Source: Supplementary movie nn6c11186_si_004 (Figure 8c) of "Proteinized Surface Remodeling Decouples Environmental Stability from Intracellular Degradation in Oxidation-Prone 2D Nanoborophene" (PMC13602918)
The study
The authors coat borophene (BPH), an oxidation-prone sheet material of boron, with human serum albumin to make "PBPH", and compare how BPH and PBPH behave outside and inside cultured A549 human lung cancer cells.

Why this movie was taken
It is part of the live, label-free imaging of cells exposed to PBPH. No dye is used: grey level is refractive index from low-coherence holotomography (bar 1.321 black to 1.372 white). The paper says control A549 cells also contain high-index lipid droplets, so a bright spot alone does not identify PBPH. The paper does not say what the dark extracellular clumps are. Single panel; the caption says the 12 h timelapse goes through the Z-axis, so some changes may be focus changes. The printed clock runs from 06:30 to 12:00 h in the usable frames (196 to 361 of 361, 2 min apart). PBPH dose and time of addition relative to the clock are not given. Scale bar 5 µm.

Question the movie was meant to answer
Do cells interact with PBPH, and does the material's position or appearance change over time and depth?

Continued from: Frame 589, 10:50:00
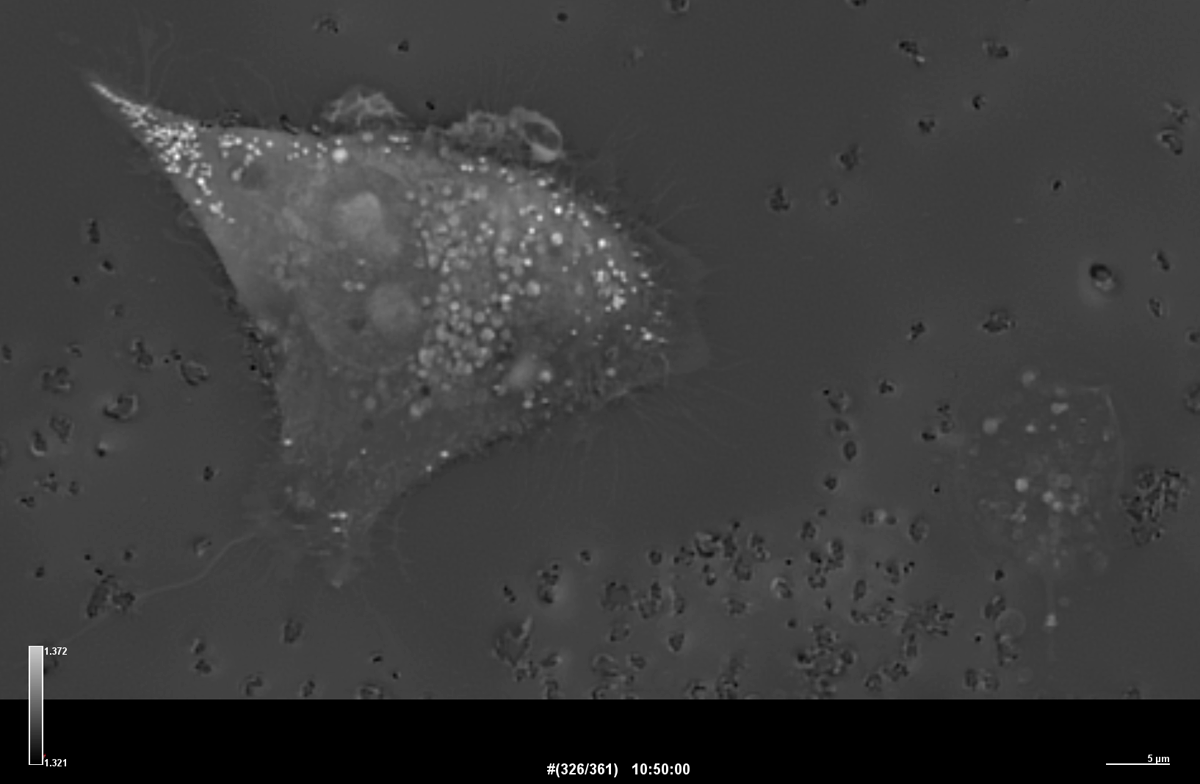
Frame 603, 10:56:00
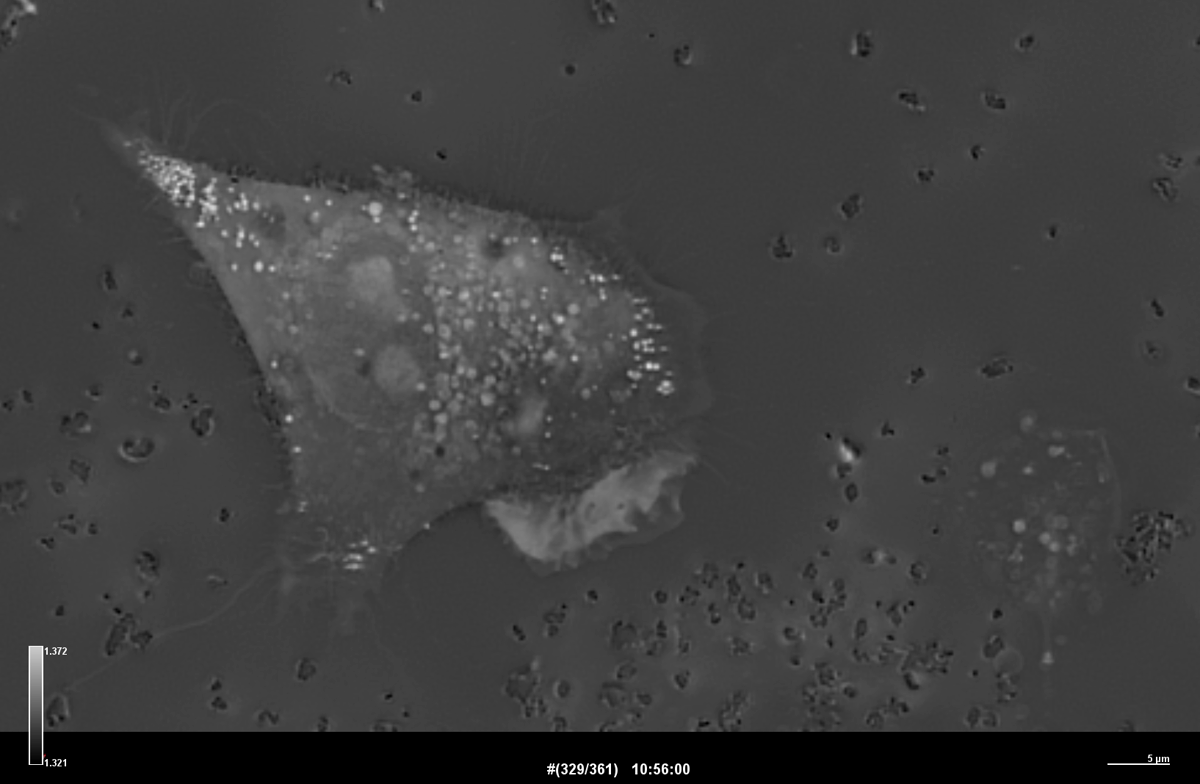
The cell has shut down protrusion on the nucleus's flank and restarted it on the opposite one. The tailward ruffle shrank to knobs, so my suggestion that the wave was passing rearward was wrong. Beside the organelle cluster, where there was no sheet at 10:52, one about 12 µm wide appeared by 10:54, then lengthened mainly toward the front to about 17 µm. Its high index suggests dense, newly assembled actin and membrane.

The pocket in the failing sheet flattened into a slit against the margin by 10:54. A low-index, round spot now lies about 3 µm inside, near that site. It could be a sealed macropinosome, but closure was not seen, and focus may have revealed an older vacuole.

Against the clumps, the nucleoli moved about 1 µm toward the new sheet. Tail granules packed tightly by 10:54, then loosened again.

A dark speck at the margin at 10:52 lay where the sheet arose and is no longer distinguishable; the sheet may have covered it, but uptake remains unshown.

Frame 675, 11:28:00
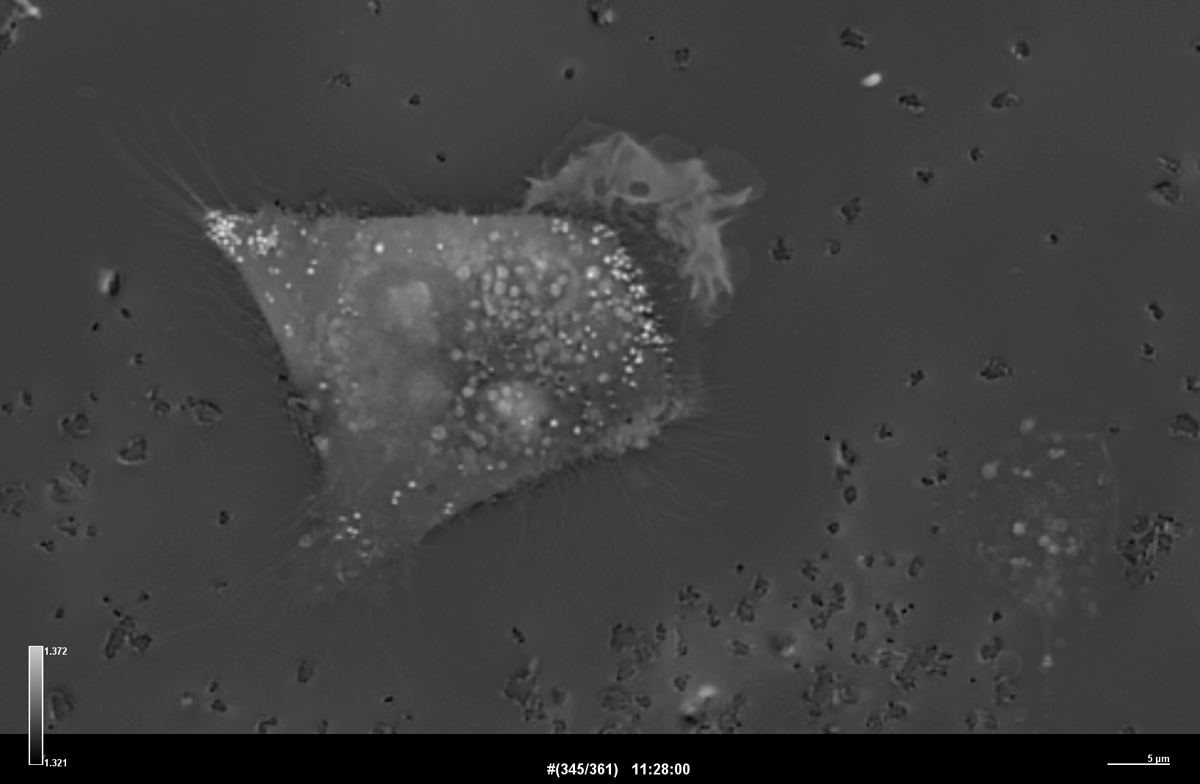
The cell has released its tail and shortened, turning another round of protrusion into real body displacement. The sheet beside the organelle cluster swept round to the front by 11:06, leaving a broad low-index lamella, compacted to a lobe by 11:16 and failed by 11:28. A new ruffle rose on the nucleus's flank by 11:22, before that lobe was gone, again fitting overlapping actin waves.

The tail tip largely held until 11:22, then pulled in about 6 µm, fanning out retraction fibres. The nucleoli advanced 2-3 µm with it, while the front granules barely gained ground. Actomyosin tension probably broke the rear adhesions, more a recoil than new reach.

The rear-margin clump moved about 3 µm with the margin while free neighbours stayed, strengthening the case for attachment. Several clumps the sheet crossed are missing since it withdrew. The cell may have dislodged, carried or engulfed them; uptake remains unshown, and round spots in both sheets have unknown contents.

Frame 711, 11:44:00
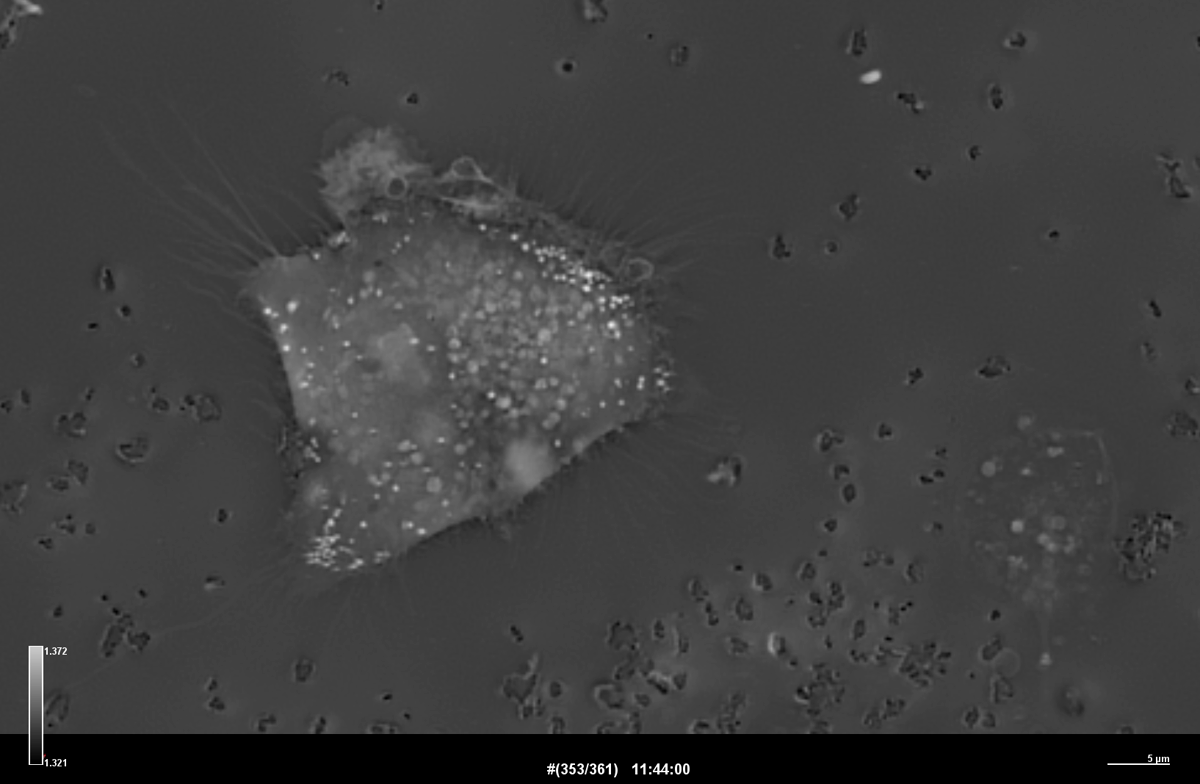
The cell is carrying its protrusive wave rearward along the nucleus's flank, the route I suggested too early at 10:50. By 11:36 the front end of the sheet had faded to fibrous lamella while the tailward end stayed dense; it shrank to a lobe by 11:40 and now lies near the tail, about 20 µm from where it began. Actin probably assembles at one end while the other loses support.

The old tail corner pulled in another 6 µm or so onto retraction fibres, and its granules dispersed as others collected in the trailing corner, probably rerouted on microtubules. The nucleoli slid 3-4 µm toward the opposite flank, so contraction is reshaping the body more than advancing it.

The sheet's low-index pocket gained a neighbour, then a larger one stood alone. Rimmed compartments now sit at the margin, consistent with macropinocytic cups or folded membrane; closure is unseen. A clump the sheet crossed after 11:38 is missing near one, possibly covered or carried; uptake remains unshown.

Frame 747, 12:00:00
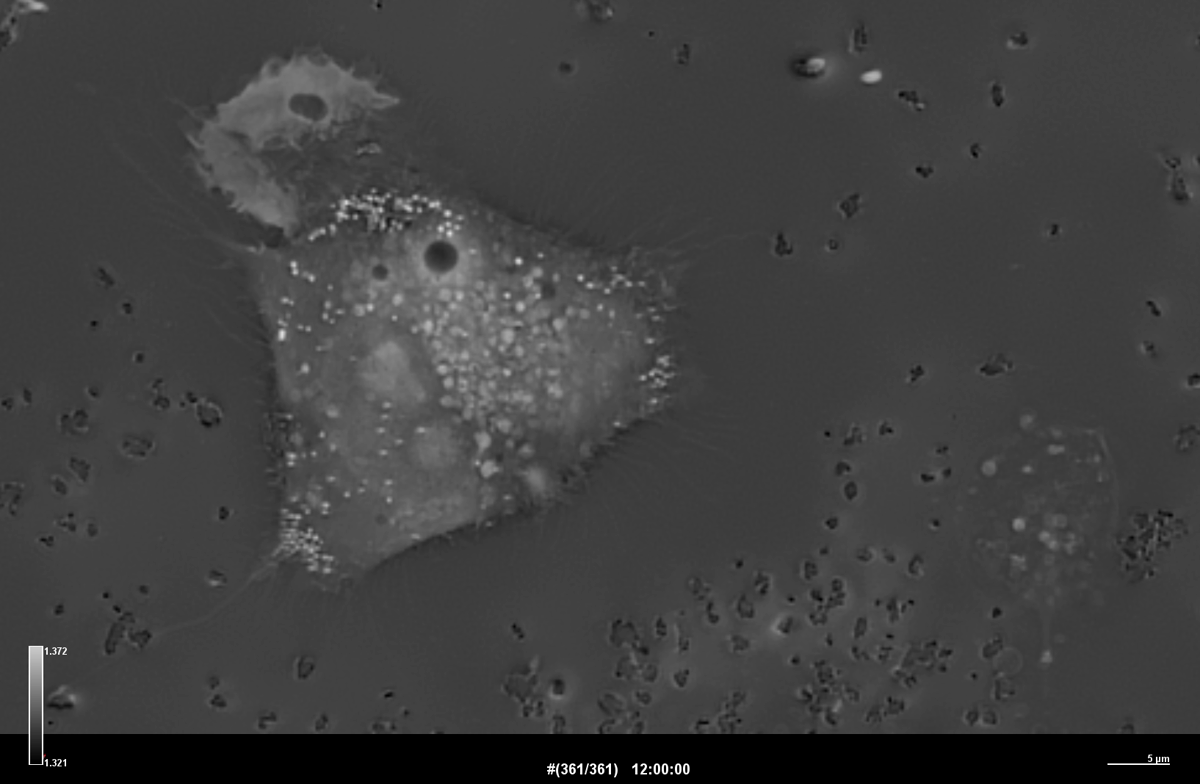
The cell has probably swallowed medium by macropinocytosis again. A rimmed fold at the margin stood out as a ring about 3 µm wide from 11:46 to 11:50. By 11:52 it was gone, and a round, low-index vacuole of similar size lay about 3 µm inside. A smaller spot moved from the old lobe's base into the cell. Both have persisted while that lobe regrew. Sealing was not seen, but the order of rimmed fold, its loss and a vacuole inside repeats what followed the failed sheets near 10:24 and 10:52, which makes an older vacuole revealed by focus less likely.

The lobe shrank until 11:48, then regrew from the same site, so the wave re-ignited instead of moving on. Its dense arc now reaches 5-6 µm farther, leaving fibrous lamella on one side. Granules packed behind it, while the nucleoli slipped 2-3 µm away.

Two clumps the sheet crossed are no longer distinguishable, and a ragged fragment lies on the lamella, possibly one of them carried inward. The blurred body still lies near the opposite margin. The vacuoles appear fluid-filled; PBPH uptake remains unshown.

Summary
An adherent A549 cell sweeps its surroundings with actin-like sheets while contraction and changing adhesion reshape its body. From 06:30 sheets grew, lasted roughly 10-40 min and failed. They first seemed to alternate between flanks, but from 08:54 they travelled laterally, reversed (09:34), stalled (09:48) and sometimes overlapped (09:26, 11:22). Self-exciting actin waves with local exhaustion and recovery would explain this, though no actin marker was used.

The body followed poorly. It slid rearward until 08:08, stepped forward about 1 µm by 08:24, and many small moves reversed. Tail release by 11:28 shortened the cell, and flank contraction continued to the end. Against the clumps, the nucleus ended roughly 12 µm from its start, mostly sideways, so sustained migration in the direction of protrusion is not shown. Dense granules, probably lipid droplets, repeatedly regrouped behind active sheets and in the tail. Failed sheets left low-index vacuoles inside the cell (10:30, 10:56, 11:52), probably by macropinocytosis.

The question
Interaction: yes. Sheets cleared more than a dozen clumps from the ground they crossed, while neighbours just outside stayed in place and in focus, so focus alone is unlikely to explain the losses. A ring-shaped clump vanished under a flap at 07:14-07:16, and a blurred body appeared about 6 µm inward; its dark, ragged edge came into focus at 09:30-09:54, and it stayed with the cell to 12:00. A companion movie of the same cell, focused higher, shows a ragged dark clump at this place. Other material lined the rear margin from the first frame and moved with it.

Uptake of PBPH is not shown. The carried clump may ride on the surface, other lost clumps cannot be followed, and the vacuoles look fluid-filled. Similar clumps surround cells in the study's other movies, and the companion's index-based colouring also marks cell edges, so neither identifies PBPH. Carried material changes position; changes in its appearance or depth cannot be separated from focus here.

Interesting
First, the cell seems to scavenge: a flap draws in loose material and the cell keeps it for hours. I am fairly sure of the clearing and retention, less sure that the ring-shaped clump and the carried body are the same, and unsure whether it lies inside. Fluorescent albumin on PBPH, a membrane-impermeant quencher and z-stacks would tell.

Second, the nucleus and its organelle cluster seem to turn together. If the nucleoli keep their identities, their axis turned about 145° overall between 06:30 and 12:00, mostly in one sense and fastest at 10:28-10:36. Dynein, microtubules or actin flow could drive this. I am fairly sure of the rotation, unsure of its cause. Track nuclear and centrosome markers with dynein or myosin inhibitors.

Third, a compartment can be followed almost continuously from a failing sheet (10:22), through a rimmed fold (10:24-10:26), into the cell (10:30-10:46), and similar sequences recur at 10:48-10:56 and 11:46-11:52. I am fairly confident that this is macropinocytosis, though sealing was never resolved; in macrophages sealing needs PI3K although ruffling does not [PMC8355319]. Test with fluorescent dextran, fast z-stacks, EIPA and a PI3K inhibitor, beside unexposed cells.

